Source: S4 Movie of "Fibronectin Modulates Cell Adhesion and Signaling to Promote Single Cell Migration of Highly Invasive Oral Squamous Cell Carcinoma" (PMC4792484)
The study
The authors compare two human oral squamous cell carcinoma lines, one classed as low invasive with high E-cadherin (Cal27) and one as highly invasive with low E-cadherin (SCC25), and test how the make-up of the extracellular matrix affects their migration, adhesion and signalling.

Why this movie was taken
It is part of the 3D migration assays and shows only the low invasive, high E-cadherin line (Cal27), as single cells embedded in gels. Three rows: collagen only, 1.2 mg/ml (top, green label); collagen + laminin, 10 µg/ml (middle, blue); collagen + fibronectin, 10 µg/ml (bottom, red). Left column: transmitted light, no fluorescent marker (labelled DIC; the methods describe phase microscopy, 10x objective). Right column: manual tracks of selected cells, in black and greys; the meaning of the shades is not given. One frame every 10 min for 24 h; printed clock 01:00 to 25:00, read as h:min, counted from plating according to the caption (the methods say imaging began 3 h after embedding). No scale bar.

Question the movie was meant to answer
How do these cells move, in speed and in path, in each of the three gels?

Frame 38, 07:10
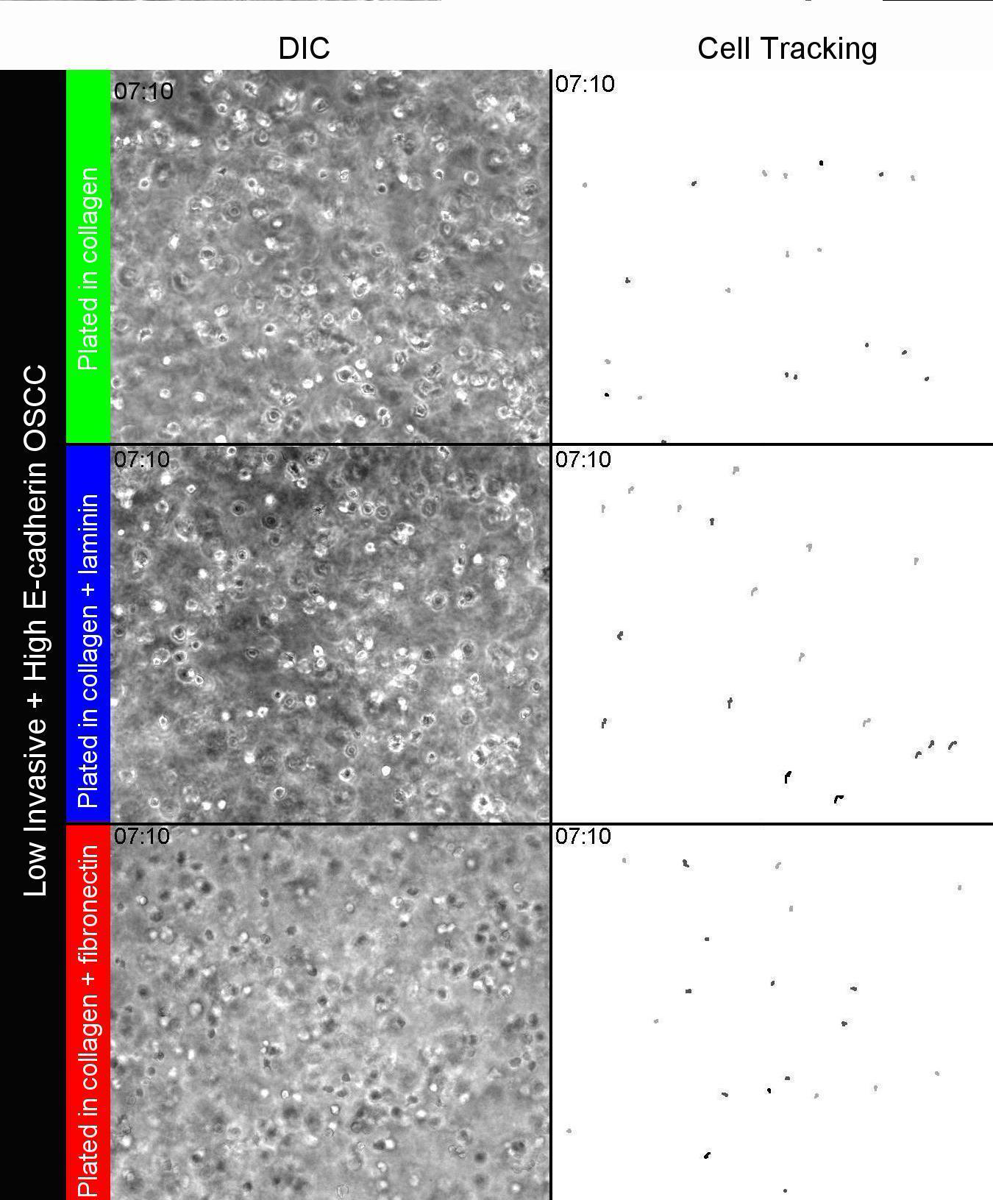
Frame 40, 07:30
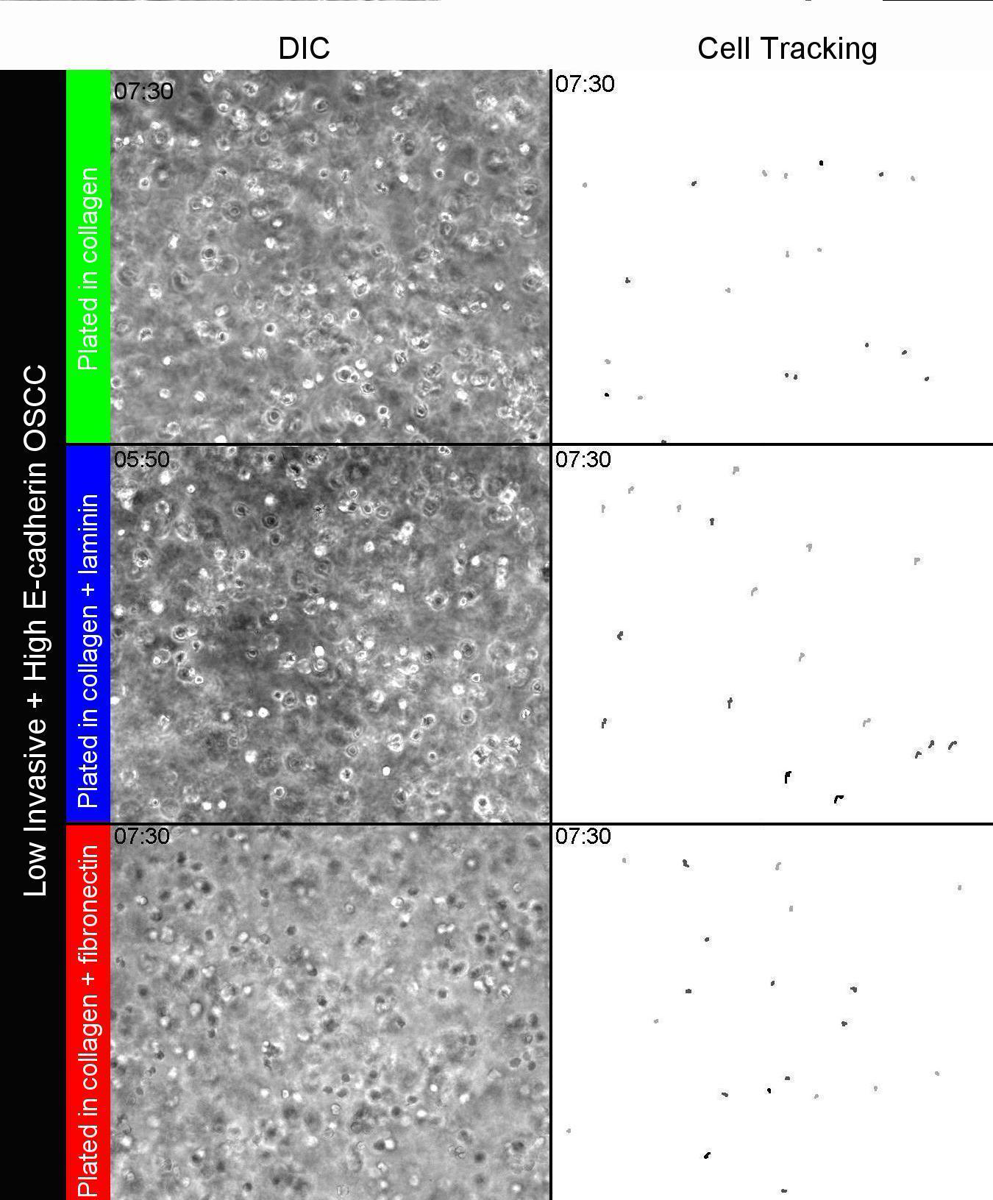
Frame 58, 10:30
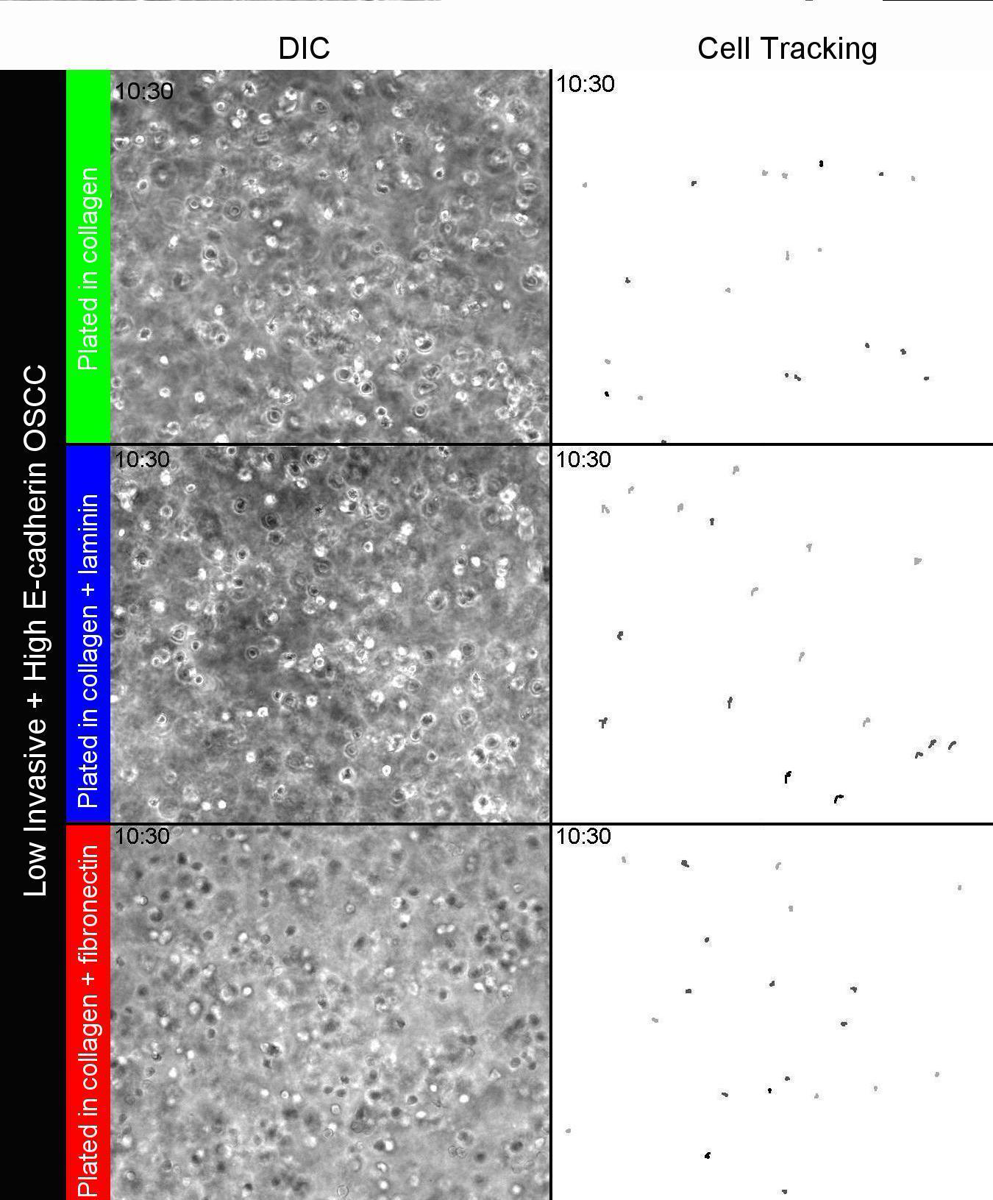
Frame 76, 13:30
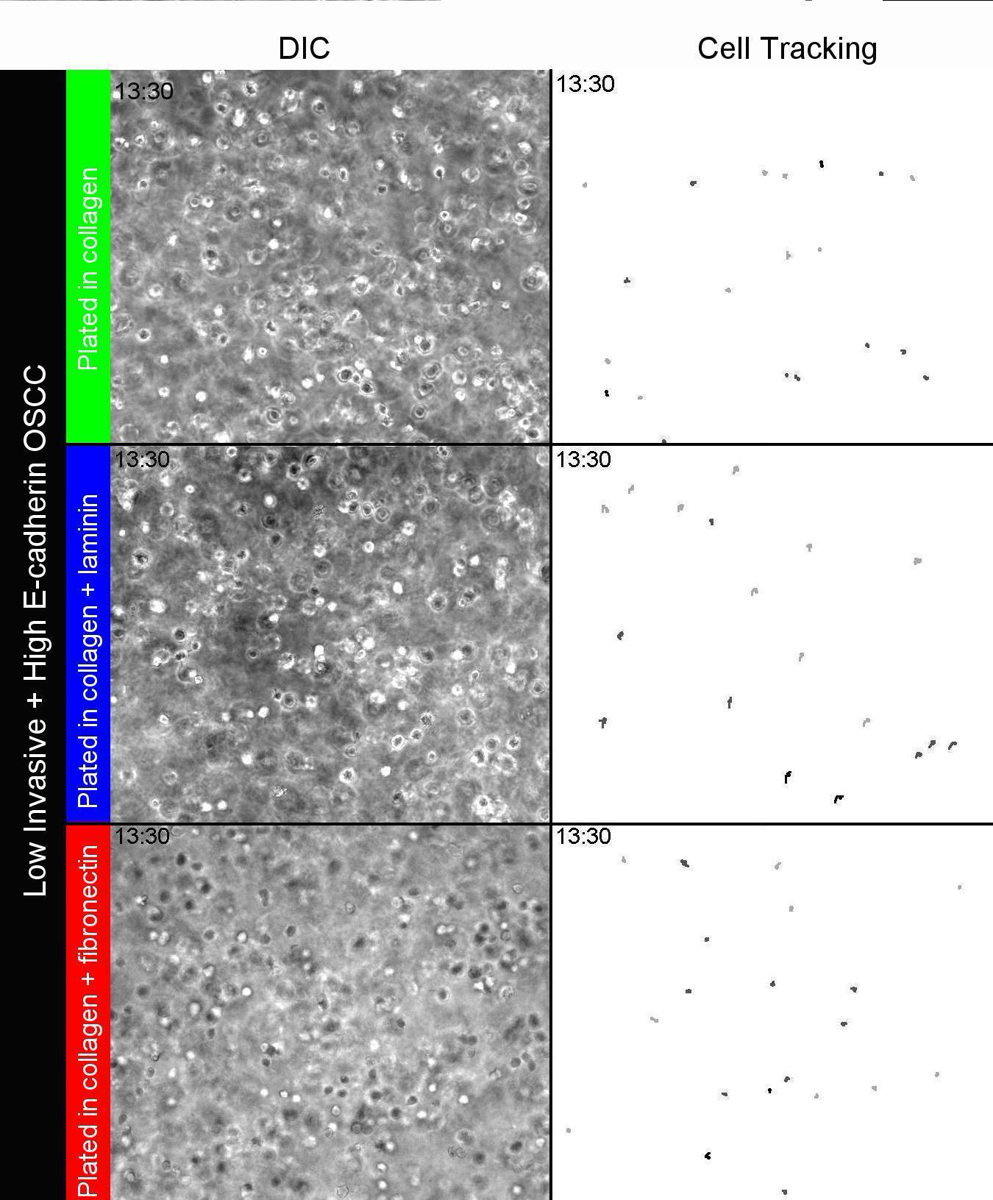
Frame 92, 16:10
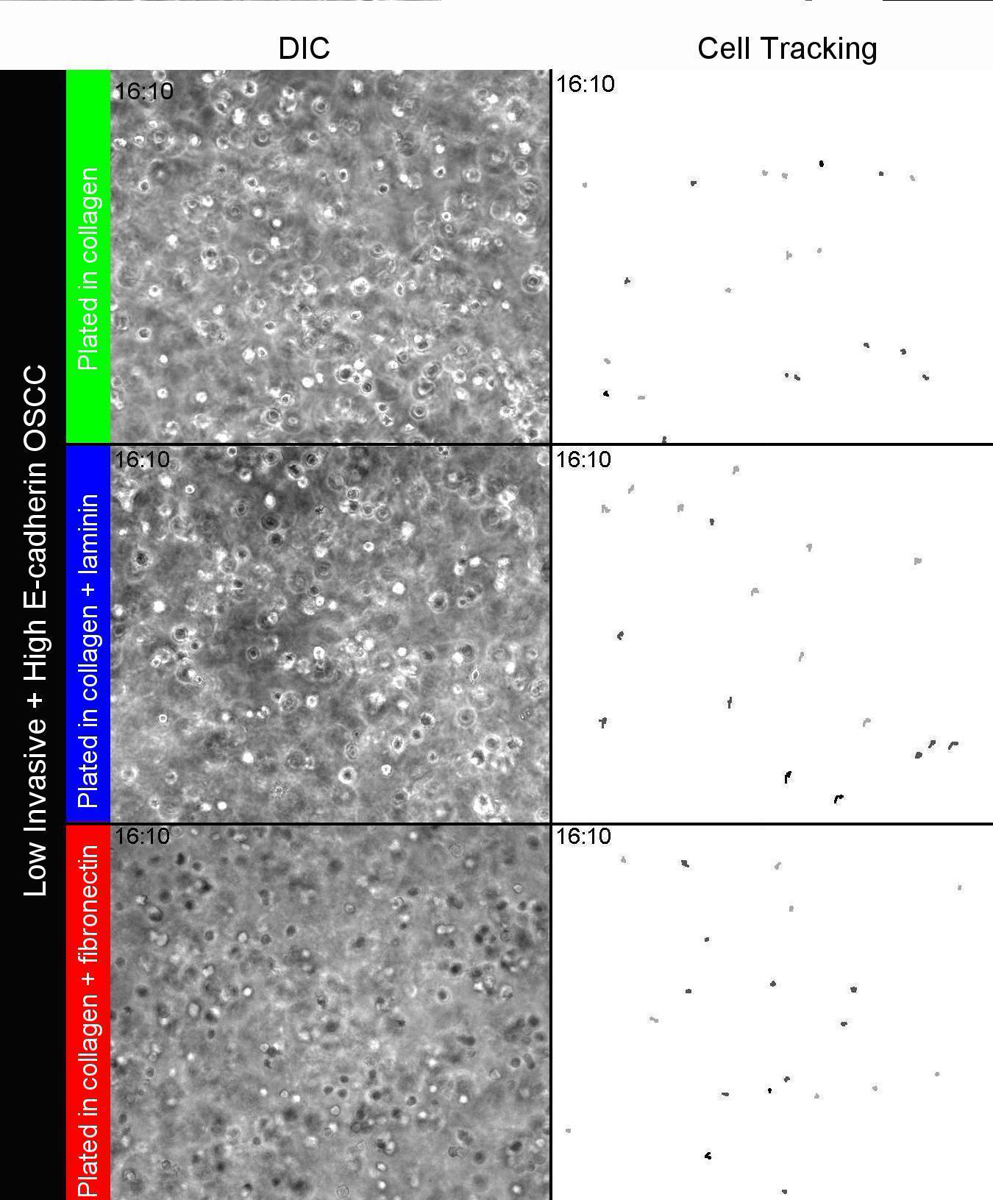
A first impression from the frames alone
A cluster of touching cells compacts stepwise into one smooth refractile body and takes in a neighbour. Frames: several small bodies pack into a lumpy body by 07:10. A round neighbour comes into broad contact by about 16:10. By 19:20 one outline remains, and it stays compact and bright to 25:00. Established knowledge: E-cadherin drives compaction, but matched epithelial cells can also internalise each other (entosis), phagocytose dying cells or fuse. Inference: in a field with almost no migration, this slow consolidation over half a day is one of the clearest cell-driven rearrangements. The loss of internal boundaries goes somewhat beyond simple contact tightening.

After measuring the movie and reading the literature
One small cell group packs into a clump
In a collagen-fibronectin gel, one group of three neighbouring mouth-cancer cell bodies pulls together over a day into one compact clump, after one of them appears to divide; the other close groups counted in that gel do not do this, and the picture cannot tell tight packing from overlap in depth or from one cell entering another.

The tests that would settle the mechanism, depth sections and labels for membrane, nuclei, death and E-cadherin, cannot be made on this movie. What follows is shape and timing only.

Cal27 cells in the collagen-fibronectin gel barely travel, yet one group near the row label rearranges. At 01:00 it is three separate bright bodies. The right two form a lumpy mass by 07:10, while a round neighbour stays apart. Their outlines meet around 11:00, separate, and join for good at about 16:00-17:00. The joint outline is heart-shaped at 19:20 and compact only towards 22:00-24:00: solidity rises from 0.77 to 0.95, and the long axis falls from 28.8 to 14.5 px. Panel drift is about 1 px, and dimming is gradual. The observation is real, with smoothing later than stated.

The first reader missed a step. Between 15:00 and 15:10 the neighbour becomes two lobes within one frame, a change above 99.9% of windows, without a field-wide jump. It looks like division. Five other such splits were picked in this row; in four the pair goes back to one outline (aspect near 3 to 1.3-1.4), and so does the one collagen pair measured. At this resolution, then, a lost boundary is no sign of engulfing or fusion. It is no proof of adhesion either: the areas of returned pairs do not grow consistently, so a pair turning in depth would look the same.

A count speaks against a general behaviour. Thirteen close bright pairs at the start belong to nine groups, and only this one packs into one body; in another, a body simply fades. Detected bright bodies fall from 59 to 42, so fading, focus change or death occur in this field. On Matrigel, two Cal27 groups looked at closely merge or round up, which makes compaction plausible. High E-cadherin in this line (Fig 3) suits it but was not tested here, and SCC25 was not compared by count. I put compaction of living neighbours at about 70%, overlap in depth at 15%, and entosis, perhaps with division (PMC5505699), at 6%.

The passages and figures of the source paper that I opened give speed, persistence, adhesion proteins and a model, but not cells joining in these gels. Tumour cells that multiply and coalesce in 3D are known (PMC4366230), as is smoothing of loose clusters (PMC8358442). What remains is a single early example. Whether division helps resting cells into lasting contact is open; one event cannot decide it.

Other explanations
1. Overlap in depth or focus change as the main cause: one focal plane, bodies about 7 px wide, areas of returned pairs not growing; against it, gradual approach and rounding of the group; about 15%. 2. Entosis, including mitotic entosis (PMC5505699): the order (rounding, splitting, joining within hours) is compatible and no z-stack excludes it; against it, no inner ring or vacuole is resolved and the joining lobe stays outside for hours; 6%. 3. Dead or dying cells, debris or phagocytosis: some bodies in the field fade or crumple; against it for this group, repeated shape changes and a symmetric split whose parts do not scatter; the split could still be fragmentation; 7%. 4. Cell fusion: not testable; 1%. 5. Passive gel shrinkage: panel drift about 1 px against about 14 px of contraction; 1%.

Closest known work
Nearest opened: PMC4366230 (by passages): tumorigenic lines in 3D Matrigel multiply into aggregates that coalesce; same: multiplication and joining in 3D; differs: other tumour types, larger aggregates, coalescence after about 95-140 h, specialised cells. What is left as new is only one early, few-cell example in Cal27 in collagen-fibronectin. PMC8358442 (by passages): ovarian clusters in suspension coalesce and mature to smooth contours; differs: suspension, lumen, basement-membrane coat. PMC5505699 (by passages): mitosis can drive entosis; same: a dividing cell joins a neighbour; differs: internalisation proved by confocal and electron microscopy, mostly after Cdc42 loss. Search openings only, not opened: PMC5338862 (melanoma coalescence in Matrigel), PMC4609350 (cell-in-cell events in head and neck cancers), PMC5624876 (entosis stages in A431 and MCF7), PMC4872764 (division in 3D collagen).

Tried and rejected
Drift or splicing as the cause: rejected. Idea that packing is general in this gel: came out against, 1 of 9 groups. A wide-box threshold took in background parts; re-measured with a local box. Collagen divisions in a check used swapped coordinates and are discarded; a check shows four by eye, of which about three return to one outline, and a check measures one. SCC25 (S5): the detector mostly returned moving or blebbing cells and one clear fibronectin-gel division whose daughters stay apart (f89), so no comparison of lines is claimed. Laminin-row detections were mostly shape changes of bright cells. Searches on oral-cancer entosis and 3D aggregation found no Cal27 match, in titles and abstracts only.

